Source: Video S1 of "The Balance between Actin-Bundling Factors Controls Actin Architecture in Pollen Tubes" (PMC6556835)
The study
The authors grow Arabidopsis pollen tubes in vitro and ask how different actin-bundling proteins, FIM5 (a fimbrin) and PLIM2a/PLIM2b (LIM-domain proteins), together affect actin filaments in the shank, the part of the tube behind the tip. They compare wild type with mutants lacking one or more of these proteins.

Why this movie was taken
It is the wild-type reference for a set of live-cell movies, one per genotype. No treatment is mentioned. Actin filaments are labelled with Lifeact-EGFP, shown in greyscale (brighter means more label). A single panel shows an enlarged part of the shank of one tube. Images were taken every 2 s; the printed clock runs from 0 to 38 s over 20 frames. No scale bar is visible in the frames supplied, and the direction of the tube tip is not marked.

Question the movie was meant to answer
How are actin filaments arranged in the shank of a wild-type pollen tube, and what, if anything, changes in them over tens of seconds?

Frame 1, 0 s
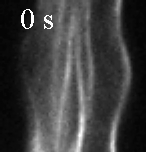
The shank of this pollen tube is built around long actin cables, the tracks that carry the tube's internal traffic. In pollen tubes generally, myosin XI motors haul organelles and vesicles along such cables, driving cytoplasmic streaming that runs toward the tip along the edges and back through the centre. Each cable is a bundle of filaments held together by crosslinkers; fimbrin FIM5 and the LIM proteins PLIM2a and PLIM2b are the ones tested in this study. In this wild-type tube all three should be present, so it shows how steady or restless normally bundled actin is over tens of seconds.

At the start, Lifeact-EGFP reveals several cables, nearly all running lengthwise. One follows the cortex of one flank, bowing outward with the tube's edge. In the interior, two cables lie close together at one end and diverge at a shallow angle, with a third alongside; whether the two are joined or merely overlap cannot be told from one frame. Signal varies along single cables, brightest on one stretch of an interior cable, probably because more filaments are packed there, although a cable leaving the focal plane would also dim. The haze between them is probably unbound Lifeact, fine filaments and out-of-focus actin.

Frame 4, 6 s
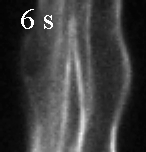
The interior cables are being drawn together while the cortical cable stays put, so bundled actin in this shank is flexible and shifts sideways within seconds. The two diverging interior cables now form a sharper fork. Near its apex they blend into one broad, blurred strand, with separate cables resolvable only farther from it than at the start. Along the far stretch the movement belongs to the arm away from the third cable, which has swung toward its almost stationary neighbour and narrowed the fork by about a sixth. These shifts build up over successive frames.

Whole cables keep their continuity as they move, which suggests displacement, probably by myosin-driven streaming or organelles pushing past, rather than disassembly and regrowth. Crosslinkers could then zip the cables together where they touch, but overlap at different depths would look the same, so bundling is not yet shown. The stationary arm brightens near the fork's apex while the third cable beside it dims along its middle; tilting through the focal plane could explain both as well as filament gain or loss. The steady cortical cable argues against drift of the whole tube.

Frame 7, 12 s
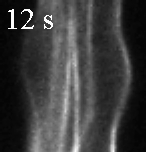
The interior actin is being rearranged by a different cable from before: the fork arm beside the third cable, nearly still until 6 s, now swings toward its partner and, at the same time, separates from the third cable on its other side. The partner, which made the earlier move, hardly shifts. The swinging arm, bowed at 6 s, is now nearly straight and in line with the strand beyond the apex. The fork has narrowed along its length, and the gap between its arms now begins slightly farther from the apex, as zipping would produce.

On the other side, the third cable now bends in to meet this arm farther from the apex than before. The arm's brightest stretch has retreated to about that meeting point, in steps over successive frames. This suggests that the bright stretch held filaments of both cables and that the bundle is peeling apart, perhaps as streaming pulls sideways and crosslinkers let go. Two cables merely overlapping, or tilting out of focus, could look similar. The cortical cable has barely moved, so it is probably better anchored.

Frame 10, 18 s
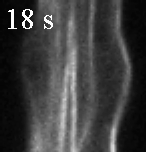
Two interior cables continue to separate while the fork beside them stays close-set, so interior actin in this wild-type shank is still changing neighbours within seconds. The third cable now meets the fork's swinging arm still farther from the apex, almost at the edge of view, and its slanting stretch stands clear of that arm. The arm's bright stretch fades as this meeting point moves away. A shared bundle peeling apart would do this, perhaps as crosslinkers release under sideways pull, but overlapping cables sliding past each other would also lose their summed signal. The arm also brightens along its middle, away from the third cable, so changing focus or filament number matters too.

The swing begun after 6 s slows sharply at about 14 s, after carrying the middle of the arm a little under a tenth of the tube's width. The partner then moves slightly the same way, and the fork narrows most along its far stretch. Its point of separation wavers before ending farther from the apex, so steady zipping is not shown. The partner brightens along its far stretch, through added filaments or better focus. The cortical cable keeps its course.

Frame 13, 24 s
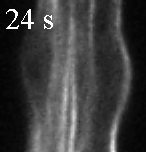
The interior bundles keep shifting and changing brightness, and the two ends of the fork behave differently. Near the apex, the gap between the arms starts farther away at 20 and 22 s, then comes most of the way back by 24 s, so the arms close and reopen there without lasting zipping. Along the far stretch they instead draw together by about a quarter, because the swinging arm bows and its far end curves toward its partner near the edge of view, probably pushed by streaming cytoplasm. A nearly even, slender gap now separates them.

The third cable's slanting stretch has moved away from the fork and faded into a diffuse band, through tilting out of focus, fraying or filament loss. The swinging arm's far stretch has meanwhile brightened while its partner's has dimmed. Because the arm brightens without the third cable beside it, its earlier fading cannot be put down to peeling alone.

Toward the opposite flank, faint strands emerge from the haze beside a more sharply bounded actin-poor region, perhaps a vacuole or large organelle pressing on the actin. The well-defined cortical cable holds its course.

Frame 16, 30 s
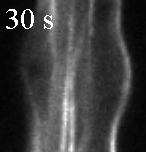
The fork closes again, and a new strand splits off on its other side, so the interior actin is still changing neighbours within seconds. The swinging arm loses its bow, and both arms move toward each other by similar amounts, narrowing the gap by about a third; from 26 s it starts progressively farther from the apex. This would fit zipping, though whether it lasts is open. The partner's signal above the haze roughly doubles while the swinging arm's changes little. Because the partner brightens even where the arms remain apart, overlap alone cannot explain it; it has gained filaments or moved into focus.

Near the apex, a faint oblique strand emerges by 30 s, angled toward the third cable. It may be filaments peeling from the bundle, or the swinging arm's continuation, making the fork a crossing.

The third cable's sharp portion shortens stepwise away from the fork, leaving haze. Severing or disassembly could do this, but so could tilting out of focus; its slanting far stretch, almost lost at 28 s, shows faintly again at 30 s. Toward the opposite flank, one cable sharpens from the haze, while the cortical cable barely moves.

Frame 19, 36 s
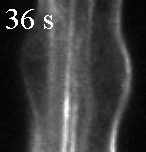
The closed stretch of the fork comes apart again within 6 s, so the close pairing of these two bundles was temporary. By 32 s the oblique strand near the apex stands out more clearly. A narrow gap then opens alongside the partner through the formerly closed stretch, although farther from the apex the arms stay as close as before. By 36 s the partner runs on as a nearly straight strand. The swinging arm lies beside it, dimmed by about a third above the haze and tapering into a faint trace roughly in line with the oblique strand.

This favours two distinct cables touching or crossing over filaments peeling from one bundle, but brief crosslinking remains possible. The partner's intense segment grows brighter as the arm dims, perhaps through filament redistribution, though the arm may simply be leaving focus.

The third cable's slanting far stretch stands out again at 32 s, then softens, so its earlier fading was probably loss of focus rather than disassembly. Its sharp portion is shorter still. Toward the opposite flank, the cable that angled inward at 32 s blurs, then reappears straighter, with a faint oblique strand beside it. The cortical cable keeps its course.

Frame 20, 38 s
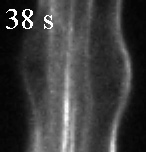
The two interior bundles can still be told apart, but the contrast between them grows within 2 s while the gap between them narrows again slightly. The partner's brightness spreads along the cable, both toward the former apex and away from it, while the middle of the swinging arm dims. Filaments shifting from one bundle to the other could do this, though a slight change in depth is as likely over so short a time. Near the apex, the oblique strand fades into haze, and the partner now shows a small sideways step, so it may be two bundles overlapping end to end.

Toward the opposite flank, the interior cable loses definition again, while the cortical cable holds its course. Over 38 s, this wild-type shank keeps its lengthwise cables, with a stable cortical bundle and interior bundles that shift, close up and separate. Streaming probably drives these movements; lasting zipping, severing and filament turnover are not shown.

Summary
Actin cables run lengthwise through this pollen tube shank. In pollen tubes generally, they are tracks for myosin-driven streaming, and crosslinkers hold their filaments together. Lifeact-EGFP shows that this layout persists over 38 s, while interior cables rearrange and the cortical cable barely moves.

At 0 s two interior cables form an open fork beside a third cable. The arm away from the third cable moves inward first, by 6 s; the other then swings toward it, mostly between 6 and 14 s, and its meeting point with the third cable moves away from the apex. The apex wavers at 18–24 s while the far ends draw together. By 30 s the fork closes to under a third of its starting width at mid-length, and by 36 s it partly reopens along the closed stretch. The partner then outshines the swinging arm, reversing their initial contrast. The third cable's slanting far stretch fades by 28 s but stands out again at 32 s. Its sharp stretch shortens from 24 s but survives at the edge of view, so disassembly is not shown.

Streaming or passing organelles probably push the interior cables, and crosslinking may briefly hold them together.

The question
The movie answers this partly. Arrangement is clear: in every frame, actin forms long bundles, mostly parallel to the tube axis, with haze between them. Change over time is also clear: interior bundles shift sideways, approach and separate, and vary in brightness (0, 12, 30 and 36 s), while the cortical bundle keeps its course.

The cause is not resolved. One optical view cannot separate bundling from overlap, or filament loss from tilting out of focus. The genotype rests on file order, which the next movie supports: its cables are curved and cross the tube, as the paper describes for fim5. Another companion movie, however, also shows lengthwise cables drawing together, so this behaviour alone does not mark wild type. One enlarged region of one tube shows neither typical behaviour nor what FIM5 or the PLIM2 proteins contribute.

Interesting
1. The cortical cable follows the tube's outward bulge throughout instead of cutting straight across. Within the bulge it is dimmer than the fork's arms, so greater thickness is unlikely to explain its stability. It may be attached to the membrane along its length, perhaps by formins; the membrane formin AtFH3 is linked to shank actin in Arabidopsis pollen tubes (PMC9232206). The stability is clear; anchoring is a moderately confident guess. Cutting the cable with a laser and watching for recoil, or imaging it in formin mutants, would test this.

2. The fork's arms reverse their relative brightness as they close and reopen. Filaments may pass between bundles in contact, but confidence is low: the partner also brightens where the arms remain apart, and tilt could do the same. Fast z-stacks with photoactivatable actin would separate these, and tagged FIM5 or PLIM2 would show whether crosslinkers gather at the contact.

3. Both flanks keep actin-poor spaces with similarly low signal inside the bulge from 0 to 38 s, yet only one is edged by a bright cable; the opposite cortex there is about a third as bright. Similar spaces on both sides argue that the lasting asymmetry lies in the cortical actin rather than in a pocket peculiar to one flank. Vacuoles could fill either space. I am fairly sure of the pattern within this focal plane, but unsure of the cause. A tonoplast marker with three-dimensional imaging would test it.

